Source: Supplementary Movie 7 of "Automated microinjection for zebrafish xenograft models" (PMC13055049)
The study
The authors build a robot that injects dyes or cancer cells into living, anaesthetised zebrafish larvae (mainly 2 days post-fertilization) lying on an agarose plate, and test it at several injection sites in several laboratories.

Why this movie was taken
It illustrates one strategy for detecting when the needle punctures the skin of a larva. It is a single view, apparently from the robot's top camera, looking down through a telecentric lens with adjustable liquid focus, at the area around the needle tip. There is no fluorescent marker. The green dots are software overlays: anchor points placed automatically on the larva around the needle tip, each linked to a few image pixels and tracked frame by frame. The thin pale lines beside some dots are not explained. The needle is driven toward and into the larva; focus can be changed during an approach. The larva's line, exact stage, injection site, frame interval and scale are not stated for this movie.

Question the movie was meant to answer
How do the anchor points and the tissue around the needle tip move, if at all, as the needle is advanced, and can this be used to tell when the skin is punctured?

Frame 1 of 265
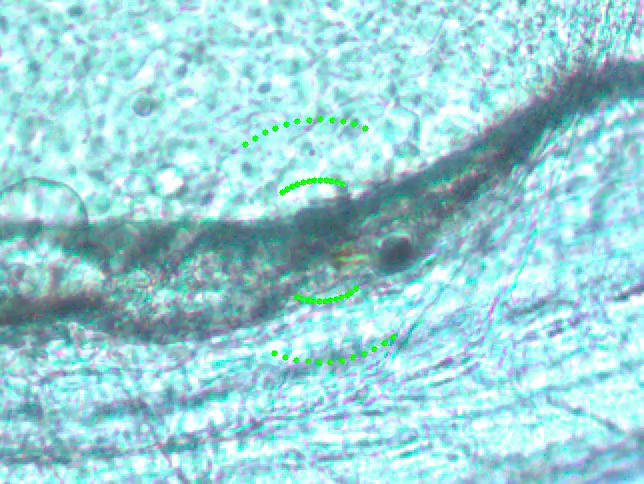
The system is the body wall of an anaesthetised zebrafish larva, about to be loaded mechanically by a needle. At around 2 days, larval skin is known to be a two-layered epidermis: flat periderm cells sealed by tight junctions over basal cells anchored to a basement membrane. Beneath it lie compliant tissues, including muscle, vessels and yolk. Such a sheet should dimple under a needle tip, dragging its neighbours along, then recoil at least partly when it tears and releases the load. The experiment asks whether tracked tissue reveals that change.

Here the larva shows a pale, granular compartment with rounded inclusions, probably yolk, bordered by a dark, curved band. On the other side, long fibrous striations suggest trunk muscle, with oblique lines that could be segment boundaries. The band probably marks the yolk–trunk margin, where curved, refractile surfaces scatter light. The compact dark spot beside it could be a pigment cell, but its identity is uncertain.

The anchors form smooth, concentric arcs on both sides of the presumed tip, sampling both tissues close to and farther from it. I see no obvious dimple or tear, but the needle itself is hard to distinguish, so this frame provides a reference rather than proof that the skin is unloaded or intact.

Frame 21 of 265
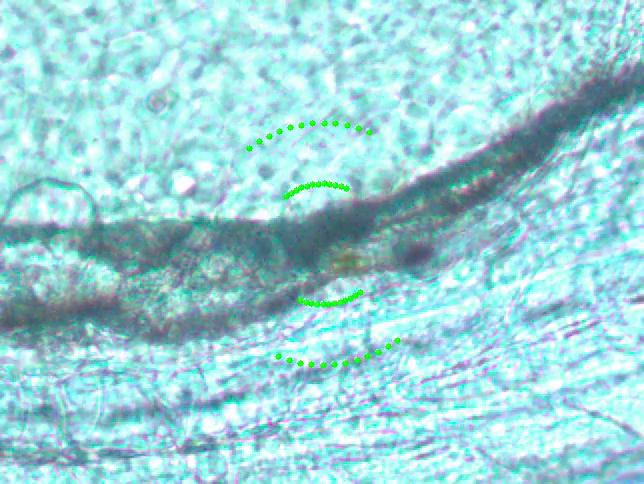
The larva is shifting as a block past the needle region, with little local indentation so far. A round inclusion in the presumed yolk, the yolk–trunk margin and the muscle striations creep by the same amount, about 2% of the field width, along the body's long axis. A faint amber glint near the arcs' centre does not share this creep, so it is probably light at the needle tip rather than larval pigment. In the same robot's injection movie, tissue likewise slides past a nearly stationary tip as the needle is advanced, so driven advance is a likelier cause than the larva losing its hold on the agarose.

Between yolk and trunk, narrow strips change their pattern from frame to frame while tissue beside them does not. Blood is probably flowing there: the dorsal aorta and posterior cardinal vein are known to run just ventral to the notochord (PMC8863375).

The anchors keep returning to the same arcs, and their small offsets match the tissue's movement since the previous frame. They therefore report each step, not accumulated position, and their wobble is a shake shared by all the tissue. The dark spot blurs as other fibres sharpen, so focus or tissue height is changing. No tissue converges on the tip or snaps back, so nothing here indicates puncture.

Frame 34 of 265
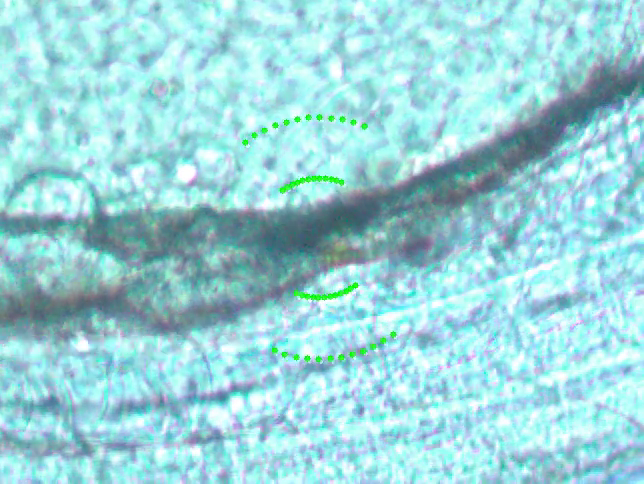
The larva keeps creeping along its long axis as one body, with only a slight underlying drift toward the yolk side. Yolk, yolk–trunk margin and trunk all move alike, so the body is being carried rather than tilting or bending. The larger sideways offset at the end of the interval is mostly the frame-to-frame shake that all the tissue shares, probably vibration of the stage or camera rather than the larva yielding.

The anchors make the same small steps as the tissue and then return to their arcs, as expected if they measure movement since the previous frame. The trunk's fine texture blurs abruptly in the last frame, to about half its usual sharpness. A blur this sudden could be shake during the exposure or a brief focus change, and does not show compression of tissue under load. Blood continues to move in the strips between yolk and trunk, so the body wall is not pressing these vessels shut. The arcs keep their spacing, and I see neither local dimpling nor recoil, so puncture remains unsupported.

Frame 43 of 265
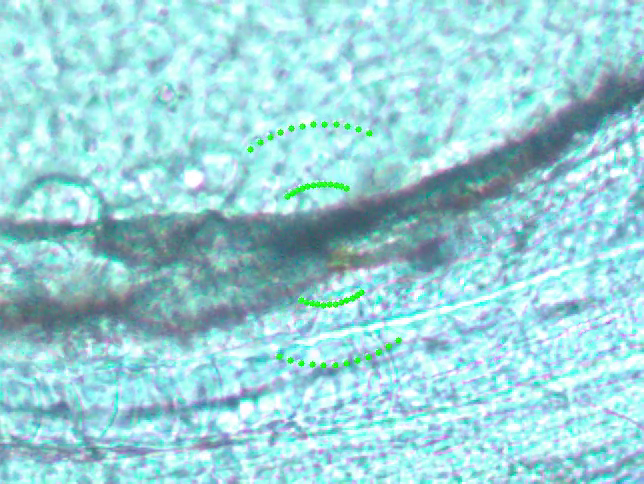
The larva continues to be carried along its long axis as a whole body. Its sideways offset toward the yolk is undone, but this is mainly the shared shake passing, since the underlying sideways drift has hardly changed. The yolk inclusions, the margin and the trunk fibres shift by similar amounts and the margin keeps its curve, so there is no sign of bending. Movement shared this evenly fits stage-driven needle advance or camera motion better than elastic tissue springing back from a tear.

The anchors step with the nearby tissue in both directions and their arcs stay evenly spaced, so the skin and tissue they sample show no clear local stretch. The trunk's fine texture regains its sharpness in the very next frame, so the earlier blur was a one-frame flicker and not lasting compression. The amber glint near the arcs' centre still lags behind the moving tissue, which strengthens its reading as something belonging to the needle. Puncture remains unsupported.

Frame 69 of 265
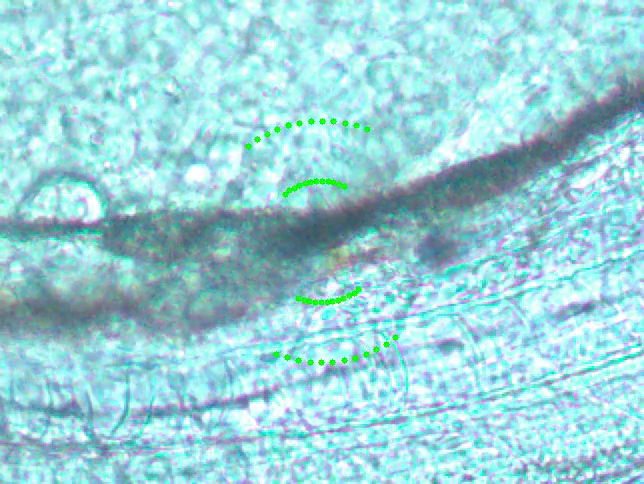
The larva keeps moving along its long axis for most of the interval, then nearly stops near the end. Sideways drift is small: slightly toward the yolk side, then back. Inclusions in the presumed yolk and the dark spot beside the margin travel together, so the skin and tissue between them show no clear stretch. One larger axial step, near frame 62, moves all the tissue alike and leaves no lasting displacement beyond the slow creep, so it is a strong shake rather than release of loaded skin. The anchors register that step fully, and follow the smaller ones too.

The optical section through the body is also changing: curved transverse boundaries emerge across the trunk, while a bright longitudinal line thins and fine lines in the yolk fade. Focus or tissue height has probably shifted, so this need not be deformation. The boundaries suggest vacuolated notochord cells inside their sheath, so the region I called muscle may be partly notochord, though segment borders remain possible. The two shifting strips lie on the yolk side of this axis, where the aorta and cardinal vein should be. No dimple or recoil supports puncture.

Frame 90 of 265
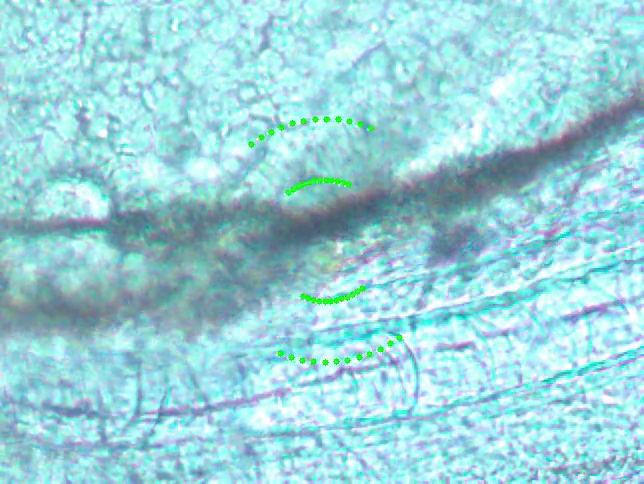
The larva is again carried along its long axis after its brief pause, at a fairly steady pace. The inclusion at the yolk margin and a curved transverse boundary in the presumed notochord advance by similar amounts, and the dark spot's centre keeps pace with them, so yolk, axis and pigment spot still travel together without shear. The spot broadens and becomes ragged, which fits a branched melanophore better than its earlier compact form did, although blur contributes.

Late on, fine outlines sharpen across the yolk region while the inclusion's rim and several notochord boundaries fade, so another depth of the body is in focus. The outlines could be yolk granules or overlying epidermal cell borders. Refocusing or tissue rising or sinking under load could cause this. In the strip beside the notochord, blood now rearranges more clearly from one frame to the next, probably because the vessel is nearer focus rather than because flow has sped up.

The anchors reproduce each step of the body, including its back-and-forth shake, and their arcs hold their spacing. I see no clear inward pull followed by recoil, so puncture remains unsupported.

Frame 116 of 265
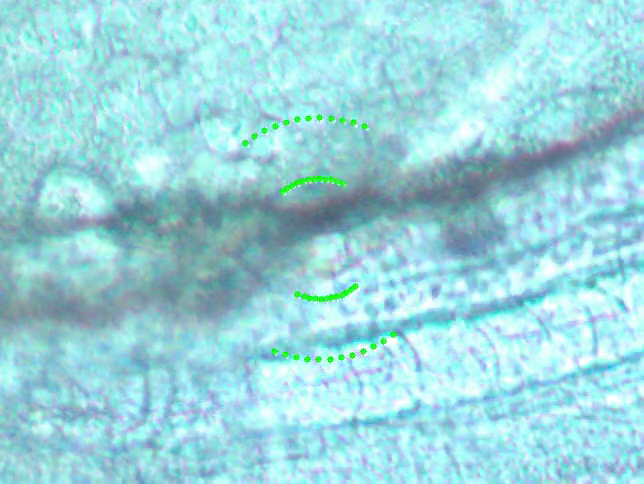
The larva's axial creep slows, while blood circulation comes into clear view in its trunk. Between the yolk and the presumed notochord, rounded cells fill a narrow, bright-edged channel. Their pattern is almost wholly replaced from one frame to the next, whereas the notochord beside them is unchanged. These are therefore moving blood cells, not vessel wall. The channel next to the notochord is probably the dorsal aorta, and a second shifting strip nearer the yolk probably the posterior cardinal vein, matching the known positions of these vessels (PMC8863375). The cells move too far between frames for me to read flow direction. Regular curved boundaries now cross more of the axis, strengthening its reading as a notochord of stacked vacuolated cells.

Trunk outlines soften gradually; two sharper losses of detail, including that in the last frame, are brief flickers. The presumed melanophore broadens and the yolk inclusion looks fuller, which fits refocusing or vertical displacement under the needle better than swelling. A pale patch near the presumed tip brightens, but could be defocused tissue.

The anchors step with the tissue, and the last frame's small step opposite to the creep is a shared shake. With no distinct indentation or recoil, puncture remains unsupported.

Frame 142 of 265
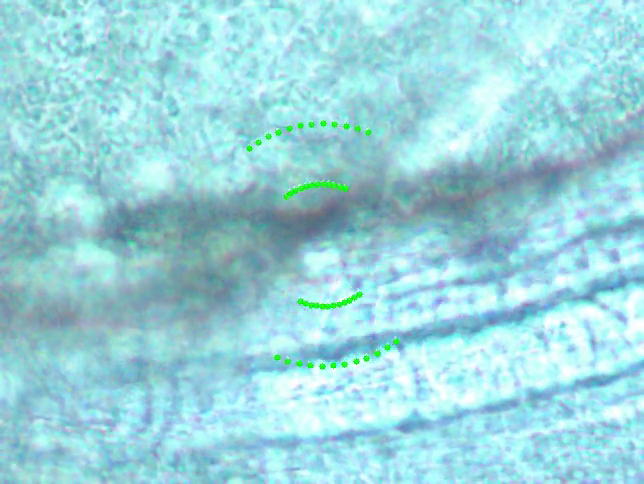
The larva's axial creep has all but stopped, and the whole body now eases toward its dorsal side while the optical section through it changes. The notochord's edges, the vessel-like channel beside it and the yolk–trunk margin all make this small shift, and the bright patch near the presumed tip isn't visibly drawn inward. If the needle is still being advanced, tissue that no longer slides past it may be moving with it and becoming loaded, but needle travel isn't visible here.

Early on, the presumed melanophore fades to a faint smear as rounded bodies sharpen into a row within the channel. Later, the yolk inclusion and many notochord boundaries dissolve. Such depth-selective change suggests refocusing or vertical displacement under load; pigment movement would not blur unpigmented tissue as well. The row keeps changing between frames while the notochord stays the same, so these are circulating blood cells rather than vessel wall or hypochord. The channel stays open and flowing, so compression isn't evident.

The anchors step dorsally, return, then step again, and the tissue makes the same steps. Those reversals are shared shake rather than loading and recoil. Puncture remains unsupported.

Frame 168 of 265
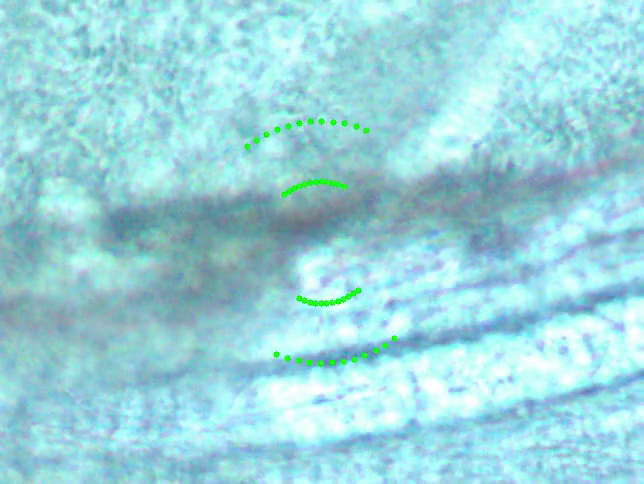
The larva's body holds nearly still along its long axis, so the earlier slip has stopped, but it continues to ease dorsally. Yolk margin and notochord share this drift; small differences between them could be tilt or blur.

The larger change is again in depth. The row of blood cells is still visible early in the interval, with the melanophore briefly compact; then both soften, along with most outlines in trunk and yolk. One focus or height shift through the tissue explains this better than pigment dispersal or vessel collapse. The strip beside the notochord still changes more between frames than the notochord does, so blood is probably still flowing there. The strip nearer the yolk no longer shows clear movement, but with so much detail lost I cannot tell blur from slowed flow.

The patch near the tip broadens at about the same time and gains a bright rim. A pale oblique band over the yolk slopes down toward the side of the arcs. It has not shared the body's earlier axial creep, so it may be the defocused needle, or a fold in the skin held by it. The broader patch could be loaded skin or simply blur.

The anchors' ventral and axial steps match movement of all the tissue. Nothing shows recoil, so puncture remains unsupported.

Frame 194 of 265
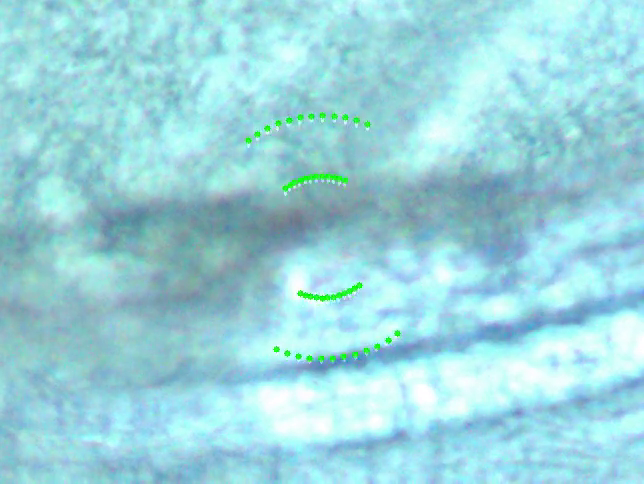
The larva now moves slightly backward along its long axis, opposite to its earlier creep, mostly in the second half of the interval, and continues to ease dorsally. Yolk inclusion and notochord share the reversal to somewhat different extents, so yolk and axis still behave largely as one connected body. A needle that had stopped sliding past the tissue and was pushing it could produce this reversal, so it may be a sign of loading. Stage motion could look the same.

Meanwhile the section through the body keeps changing: the rounded cells in the channel merge into coarse bright blobs, and then muscle striations and notochord outlines soften. The presumed melanophore becomes a broad smear whose centre is too blurred to show whether it shears against the axis; nothing requires the cell to disperse pigment. The presumed needle's outline fades too, so whether it advances is unclear.

Near the end, the anchors on both sides of the tip step ventrally together, with pale trails pointing back, and nearby tissue makes the same step. The trails thus mark displacement since the previous frame. A dimple or its recoil should move opposite sides inward or outward; this shared step is translation or shake. Puncture remains unsupported.

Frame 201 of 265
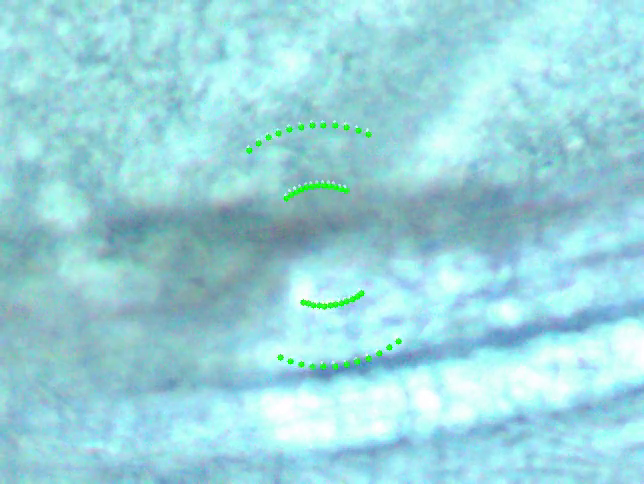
The larva eases a little further dorsally as a body, while its axial position changes only slightly. Part of the apparent dorsal shift is a single shared step into the last frame, so the underlying drift is smaller than it looks. The yolk inclusion, the notochord and the blobs in the channel near the presumed tip all creep axially by nearly the same small amount. Any extra movement of the channel is smaller than the ordinary shake between frames, so I see no reliable shear of soft tissue against the stiffer notochord.

The presumed melanophore's dorsal part fades into the surrounding shadow as the channel softens, again fitting focus or height change better than pigment movement.

The anchors' earlier ventral step reverses almost at once, and the tissue reverses with it, so this was real but shared movement rather than lost tracking. All four arcs move together, then return to their places. The pale band over the yolk and the bright patch near the tip are still present. Without opposing motion across the tip or tissue recoil, puncture remains unsupported.

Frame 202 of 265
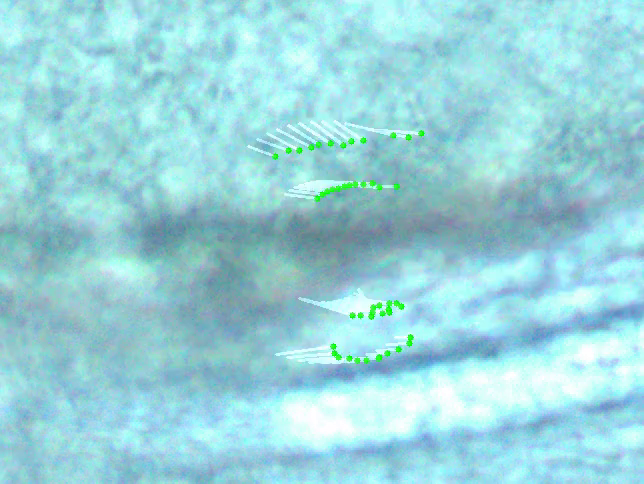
The larva's body suddenly springs along its long axis, about nine times farther in this one frame than its usual frame-to-frame shake; this is the first event that fits release of a loaded skin. The dark yolk–trunk margin and pale patches beside it jump together by about 5% of the field width, toward the side from which the presumed needle comes. The notochord's bright stretch jumps the same way, but only by about 3.5%. Unlike the earlier shared steps, tissue near the yolk thus outruns the axis, which fits soft body wall and yolk recoiling more than the stiffer notochord. An elastic epidermis pushed by a needle would recoil this way when punctured. Blur and changing depth limit confidence in that difference.

The anchors jump too. Those just on the yolk side of the tip move about as far as the margin, so this is tissue motion. The inner trunk-side arc crumples, probably because tracking lost altered texture rather than because tissue tore there.

The pale band over the yolk and the bright patch near the tip fade markedly, so focus or height also changed, or a fold in loaded skin relaxed. Puncture is now likely but unproven: no hole is visible. A rigid stage jump alone would not explain the uneven movement, but slipping with body flexion or needle withdrawal could.

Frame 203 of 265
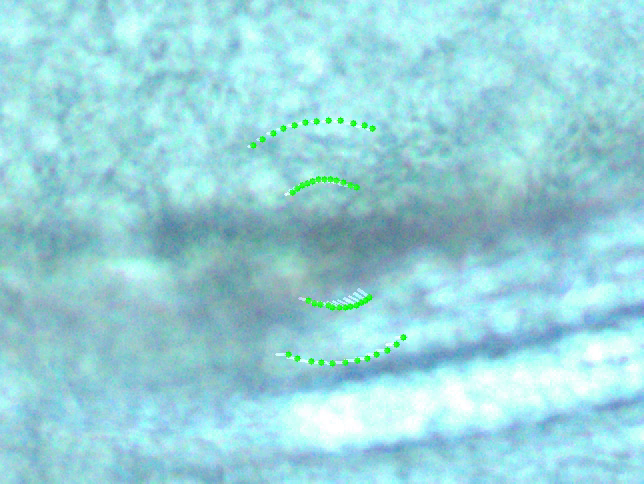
The larva's tissue does not spring back. It keeps sliding a little further the same way, by much less than in the previous frame, so the motion looks like a fast release with a decelerating tail. The yolk–trunk margin and the pale patch beside it carry on by nearly the same amount as the notochord's bright stretch, so the extra movement of the margin in the previous frame is kept rather than undone. A viscoelastic body wall and yolk relaxing after puncture would do this, but so would a larva slipping and being braked by friction on the agarose.

The anchors, by contrast, return close to their original arcs, with short lines pointing mostly in the tissue's direction. Because the tissue stays displaced, this is the usual return for a new measurement, not recoil, and the short offsets show the smaller step just made. The crumpled arc regains its shape, so the crumpling was tracking error rather than torn tissue.

Dark granules sharpen in the yolk near the margin, so tissue height or focus is still changing. Puncture remains likely, without a visible hole.

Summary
A larva's body wall couples skin, soft yolk and trunk, so a needle can move the whole body or indent it locally, and elastic tissue should recoil when skin tears. From frames 1 to about 116 the larva crept along its long axis as one body, by about 9% of the field width. An amber glint, probably at the tip, did not follow. In the robot's injection movie (Supplementary Movie 8), tissue likewise slides past a nearly stationary tip, so driven advance is the likely cause. The body then stalled, eased dorsally and moved slightly backward (frames 176–194). Its probable notochord emerged from frame 69, and changing focus or height blurred most detail by frame 168. Blood flowed in two strips between yolk and notochord, clearest around frames 91–116. At frame 202, yolk margin and trunk jumped toward the presumed needle's side, then slid a little further at 203. Frames 203–265 show one frozen image, so the aftermath was not recorded. Frame interval is unknown, so I give no speeds.

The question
Yes in part: an abrupt, large anchor shift marks one event. The anchors reset each frame and report movement since the previous one. Before 202 their offsets matched the tissue's steps almost exactly, including shake shared by all the tissue, and never converged on the tip. The largest earlier step (frame 62) moved every tissue alike. At 202 the notochord moved about two and a half times that far and the margin four times, roughly nine and fourteen times the usual shake. This uneven jump toward the presumed needle's side, after stalling and slight reversal, fits loading and release, and the authors' caption identifies the anchor shift with successful penetration. No hole, injected fluid or confirmed entry is visible; body slip or needle withdrawal remain possible from these frames alone.

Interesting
First, the yolk margin jumped about 1.5 times as far as the notochord at 202. Soft body wall may recoil more than the stiff axis, a possible strain on vessels between them. Confidence is low to moderate because of blur; labelled skin and notochord, imaged in depth at fixed focus, would test it.

Second, blood-cell patterns turned over almost completely between frames while neighbouring notochord stayed unchanged. These are probably the dorsal aorta and posterior cardinal vein, which lie ventral to the notochord (PMC8863375). Flow in the strip nearer the yolk is no longer clear after about frame 142, but so is most detail, so slowing is unproven. Erythrocyte and endothelial reporters with fast imaging would show whether needle loading slows flow.

Third, the displacement at 202–203 roughly makes up what the larva would have travelled had its early creep continued. Tissue may have stuck to an advancing needle, stored strain and then released it. This is a guess, because needle travel is not shown. Recording needle position with force sensing, and reference marks on the agarose, would separate tearing from stick–slip of the whole body.

